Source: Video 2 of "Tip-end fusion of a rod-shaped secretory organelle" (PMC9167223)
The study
The authors use live imaging of primary human umbilical vein endothelial cells (HUVEC) to study how Weibel–Palade bodies (WPB), rod-shaped secretory organelles that store von Willebrand factor (VWF), are oriented when they fuse with the plasma membrane, and which proteins take part.

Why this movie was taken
It is a close-up example from the basic description of WPB exocytosis. Cells express VWF-EGFP, which marks the WPB cargo, and were stimulated with 20 µM histamine during acquisition. The same fluorophore is shown in two illumination modes, overlaid in a single panel: TIRF (red), which lights only a thin layer next to the coverslip, at or very near the plasma membrane; and epifluorescence (green), which also shows signal deeper in the cell. Yellow/orange means signal in both. Acquisition was about 4 frames per second (methods: 2–5); stated playback is 3 frames per second, and the file repeats frames. No clock is printed. The scale bar is probably 1 µm, as in the matching figure.

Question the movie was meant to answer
How does the WPB lie relative to the plasma membrane, and how do its shape and its signal in each channel change over the recording?

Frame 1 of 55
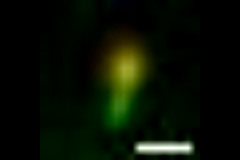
A human endothelial cell holds a single Weibel–Palade body, still elongated but already club-shaped, tilted so that one tip lies close to the plasma membrane facing the coverslip. VWF-EGFP in that tip gives both TIRF and epifluorescence signal, while the thinner other end is seen mostly in epifluorescence, so it probably sits deeper in the cytoplasm. If the bar is 1 µm, the organelle is about 1.5 µm long in projection, and its true length would be somewhat greater.

From other work, VWF is packed inside as parallel helical tubules, held compact by acidic pH and calcium, and this packing gives the organelle its rod shape. Histamine raises cytosolic calcium, which drives fusion. Opening of the pore neutralises the lumen, which brightens EGFP after a lag averaging about 57 ms (PMC3843139). The organelle keeps its rod shape for 30–200 ms, then collapses to a swollen spheroid (PMC4169479).

The experiment asks whether the membrane-near tip is where fusion happens, and how the deeper end then behaves. That tip already looks swollen, and a faint TIRF halo reaches about 0.15 µm beyond its epifluorescence outline. Fusion may therefore have begun before this image. Without an earlier image there is no baseline brightness, so whether the lumen is still acidic cannot be told.

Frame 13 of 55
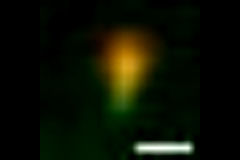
The Weibel–Palade body is bringing more of its cargo to the plasma membrane, near tip first. In one step, TIRF signal from VWF-EGFP rises about 1.7-fold, and the near tip broadens and reaches roughly 0.2 µm further forward, while epifluorescence brightness hardly changes. The deeper end draws in by about a quarter of a micrometre and dims by more than half, leaving a shorter, tapered body that has not yet rounded.

The rod may have turned or slid toward the membrane, but a tip that widens while the tail empties fits better with cargo starting to collapse toward the tip. Neutralisation of the lumen should brighten EGFP in both modes. In the same study's recording of lateral fusion, both signals jump together severalfold within one or two images. The lack of such a jump here means either that the pore is still closed and only depth is changing, or that it opened before the first image, when EGFP would already have brightened. The swollen tip favours the second reading. The change falls between two neighbouring acquisitions, about 0.25 s at the stated rate. No VWF has visibly escaped.

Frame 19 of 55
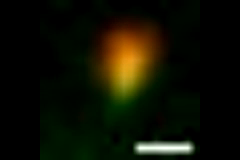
The Weibel–Palade body widens at its near tip against the plasma membrane, and more of its VWF now lies within TIRF range. TIRF signal from VWF-EGFP rises by another third, and its edge moves about 0.13 µm further forward and also sideways, while total epifluorescence stays level and its front edge barely moves. The trailing, deeper end draws in by about 0.15 µm; its stretch seen mainly in epifluorescence is fainter but still there.

If the whole organelle were sliding forward, both signals should advance together. Only the TIRF front does so clearly, while the body also grows wider in both modes, so swelling and spreading of cargo at the membrane-near end explain this step better than sliding. Brightening alone can make an edge seem to move, but the body also widens when measured relative to its own peak. Such widening happens in other recordings once a pore lets the lumen neutralise. Without an epifluorescence rise in view, the pore's opening is still not dated. The body remains tapered, with no sign of released VWF.

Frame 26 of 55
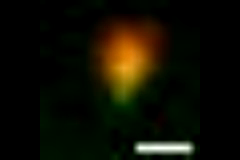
The Weibel–Palade body changes little in this interval. The near tip holds its position, total TIRF signal from VWF-EGFP rises by only about 4%, and total epifluorescence stays level. The deeper end becomes slightly narrower without clearly shortening, and a little more TIRF signal appears along the edges of the near tip. The step falls between two acquisitions, probably about 0.25 s apart.

The shaft is not clearly settling onto the membrane, since TIRF signal there is slightly lower than before and epifluorescence falls with it. A small transfer of cargo from the narrowing tail into the broad tip would fit, but so would fluctuation. After two large steps, this near-standstill suggests that the change of shape is uneven, slowing once most cargo has gathered at the membrane. A pause at a tethering or docking site is possible too, but no marker here reports one. The body is still tapered, with no abrupt EGFP brightening, full rounding or escaping VWF, so fusion is plausible but unproven.

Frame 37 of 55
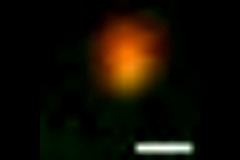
The Weibel–Palade body is losing its taper and rounding up against the plasma membrane, as its remaining deep cargo comes into the TIRF layer. The narrow trailing end first shortens by about 0.15 µm and becomes blunt, and at the same moment a faint TIRF lobe reaches about 0.2 µm out from one flank of the near tip. In a second step the lobe shrinks back into a broader tip and TIRF signal from VWF-EGFP strengthens by a sixth, while epifluorescence weakens relative to it. This leaves a short oval, with hardly any stretch seen mainly in epifluorescence.

A rod simply turning upright should look small end-on, since these organelles are typically only 0.1–0.3 µm wide. This body is now about 0.7–0.8 µm wide and has widened steadily, so swelling and cargo collapse toward the membrane-near end explain it better. That is the shape change expected after a pore opens and the tubules disorder, so fusion is probable, and my docking-pause idea now looks weaker. No EGFP jump has accompanied the change, which fits a pore that opened before recording began, though display scaling could also hide a rise. The lobe could be a bulge of the organelle or a first trace of VWF spreading at the membrane; most VWF still appears retained.

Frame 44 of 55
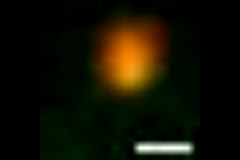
The Weibel–Palade body stays rounded against the plasma membrane and still holds most of its VWF. Its outline barely changes, but in one step epifluorescence from VWF-EGFP rises modestly through the centre and membrane-near half, while TIRF signal stays about as strong. The two signals now overlap more fully, although epifluorescence still leans toward the former trailing end, so some cargo there probably remains deeper.

This rise could be delayed EGFP unquenching as the lumen neutralises, but it is small, TIRF does not clearly rise with it, and the surrounding background lifts slightly too, so it is weak evidence for a pore. It also means that the relative loss of epifluorescence I described last time was at least partly fluctuation, not cargo loss. The lack of regrowth into a rod fits a lasting collapse after fusion, which is still inferred from shape. A pore too narrow for VWF, or slow unfolding of the tubules, might explain the retention; no release is visible.

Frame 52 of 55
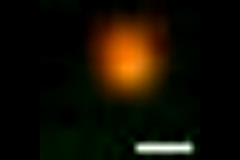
The Weibel–Palade body now lies almost wholly within the TIRF layer, as a rounded mass still pressed against the plasma membrane. In one step, TIRF signal from VWF-EGFP spreads into the former trailing end, where epifluorescence had still dominated, and the body becomes more symmetrical and very slightly broader. The last deep cargo has therefore probably settled toward the membrane, completing the collapse that began at the near tip.

Epifluorescence drops in the same step and the surrounding background dims with it, so the rise I described last time was probably fluctuation, not delayed EGFP unquenching. A small loss of VWF cannot be excluded, but no cloud or string of VWF spreads from the body and TIRF signal stays strong, so most cargo seems retained.

A tilted rod meeting the membrane by one tip and then rounding there fits end-on fusion followed by slow VWF unfolding. The pore is still inferred from shape alone.

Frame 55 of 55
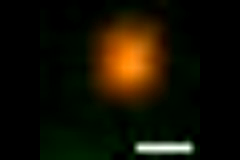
The Weibel–Palade body finishes the recording as a compact, nearly round mass at the plasma membrane, with its VWF evening out inside it. In one step, epifluorescence from VWF-EGFP shifts toward the near tip, while TIRF signal extends slightly further at the former trailing end and recedes a little at the near tip's edge. The two signals now almost coincide, so no separate deep end remains. I called the collapse complete too early last time, since cargo was apparently still rearranging, although a step this small may be partly fluctuation.

No VWF visibly spreads from the body, so most of it probably stays inside a fused, swollen organelle while its tubules unfold. The mass is now about 0.8–1.0 µm across, close to the roughly 1 µm mean diameter reported for Weibel–Palade bodies just after fusion (PMC4169479).

Over the whole movie, a tilted rod already touching the TIRF layer by one tip swells there, and its deeper end draws in until the body is round. Total TIRF signal rises more than threefold while epifluorescence grows by less than a fifth, so cargo mostly moved toward the membrane. That sequence and final size support end-on fusion. No EGFP jump or clear release was seen, so the pore itself is unconfirmed and may have opened before the first image.

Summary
Endothelial cells keep VWF condensed as acidic, parallel tubules inside Weibel–Palade bodies, which gives these organelles their rod shape. From other work, histamine raises calcium and drives fusion; the lumen then neutralises and the tubules disorder, so the organelle swells and rounds (PMC4169479). Here one body begins tilted (frame 1), with a broad tip near the plasma membrane and a thinner end seen mostly in epifluorescence, probably deeper. By frames 13–19, TIRF signal from VWF-EGFP more than doubles and broadens at the near tip while the deep end draws in. After little change around frame 26, the tail becomes blunt and the body is a short oval by frame 37, with almost all deep cargo now in the TIRF layer. It is nearly round by frames 52–55, about 0.8–1.0 µm across, with no clear VWF release. The file holds nine different images, so at about 4 per second the change spans about 2 s, with the deep end drawn in by about 1–1.25 s.

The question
The movie answers most of it. The Weibel–Palade body lies tilted, one end toward the membrane (frame 1), then shortens from the deep end while broadening at the near end (frames 13–19), and becomes oval, then round (frames 37–55). TIRF signal rises more than threefold and spreads from the near tip across the whole body. Epifluorescence retracts from the deep end but keeps nearly the same total, so the two signals finally coincide (frame 55). This supports end-on fusion followed by collapse toward the membrane, and the authors present the movie as tip fusion. The pore and its exact moment are not seen, and two illumination depths give no measured angle.

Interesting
First, the deep end is drawn into the near tip while the rod rounds, instead of swelling evenly. Cargo may disorder from the pore backward, or membrane tension may pull the rod in. The asymmetry is fairly certain, the cause is not. Fast 3D imaging with separate membrane and VWF labels, with and without actin inhibitors, would separate these.

Second, TIRF brightens without a matching epifluorescence rise. In the same study's lateral-fusion recording, both signals instead jump severalfold within one or two images. The likeliest reason is that this movie starts just after the pore opened, when EGFP had already brightened: the near tip is already swollen in frame 1. Display scaling or focus could also hide a rise, so confidence is moderate to low. Earlier images, raw intensities, a pH-insensitive tag beside EGFP, and a small extracellular dye that enters through the pore could date fusion.

Third, the rounded body appears to keep most of its VWF to the end. A faint TIRF lobe beside the near tip (around frame 31) could be a bulge or a first trace of spreading VWF, but it shrinks back. A narrow pore or slow unfolding could cause the retention, or the recording may simply be too short. Confidence in retention over this window is moderate. Longer recordings with anti-VWF antibody in the medium would test it.

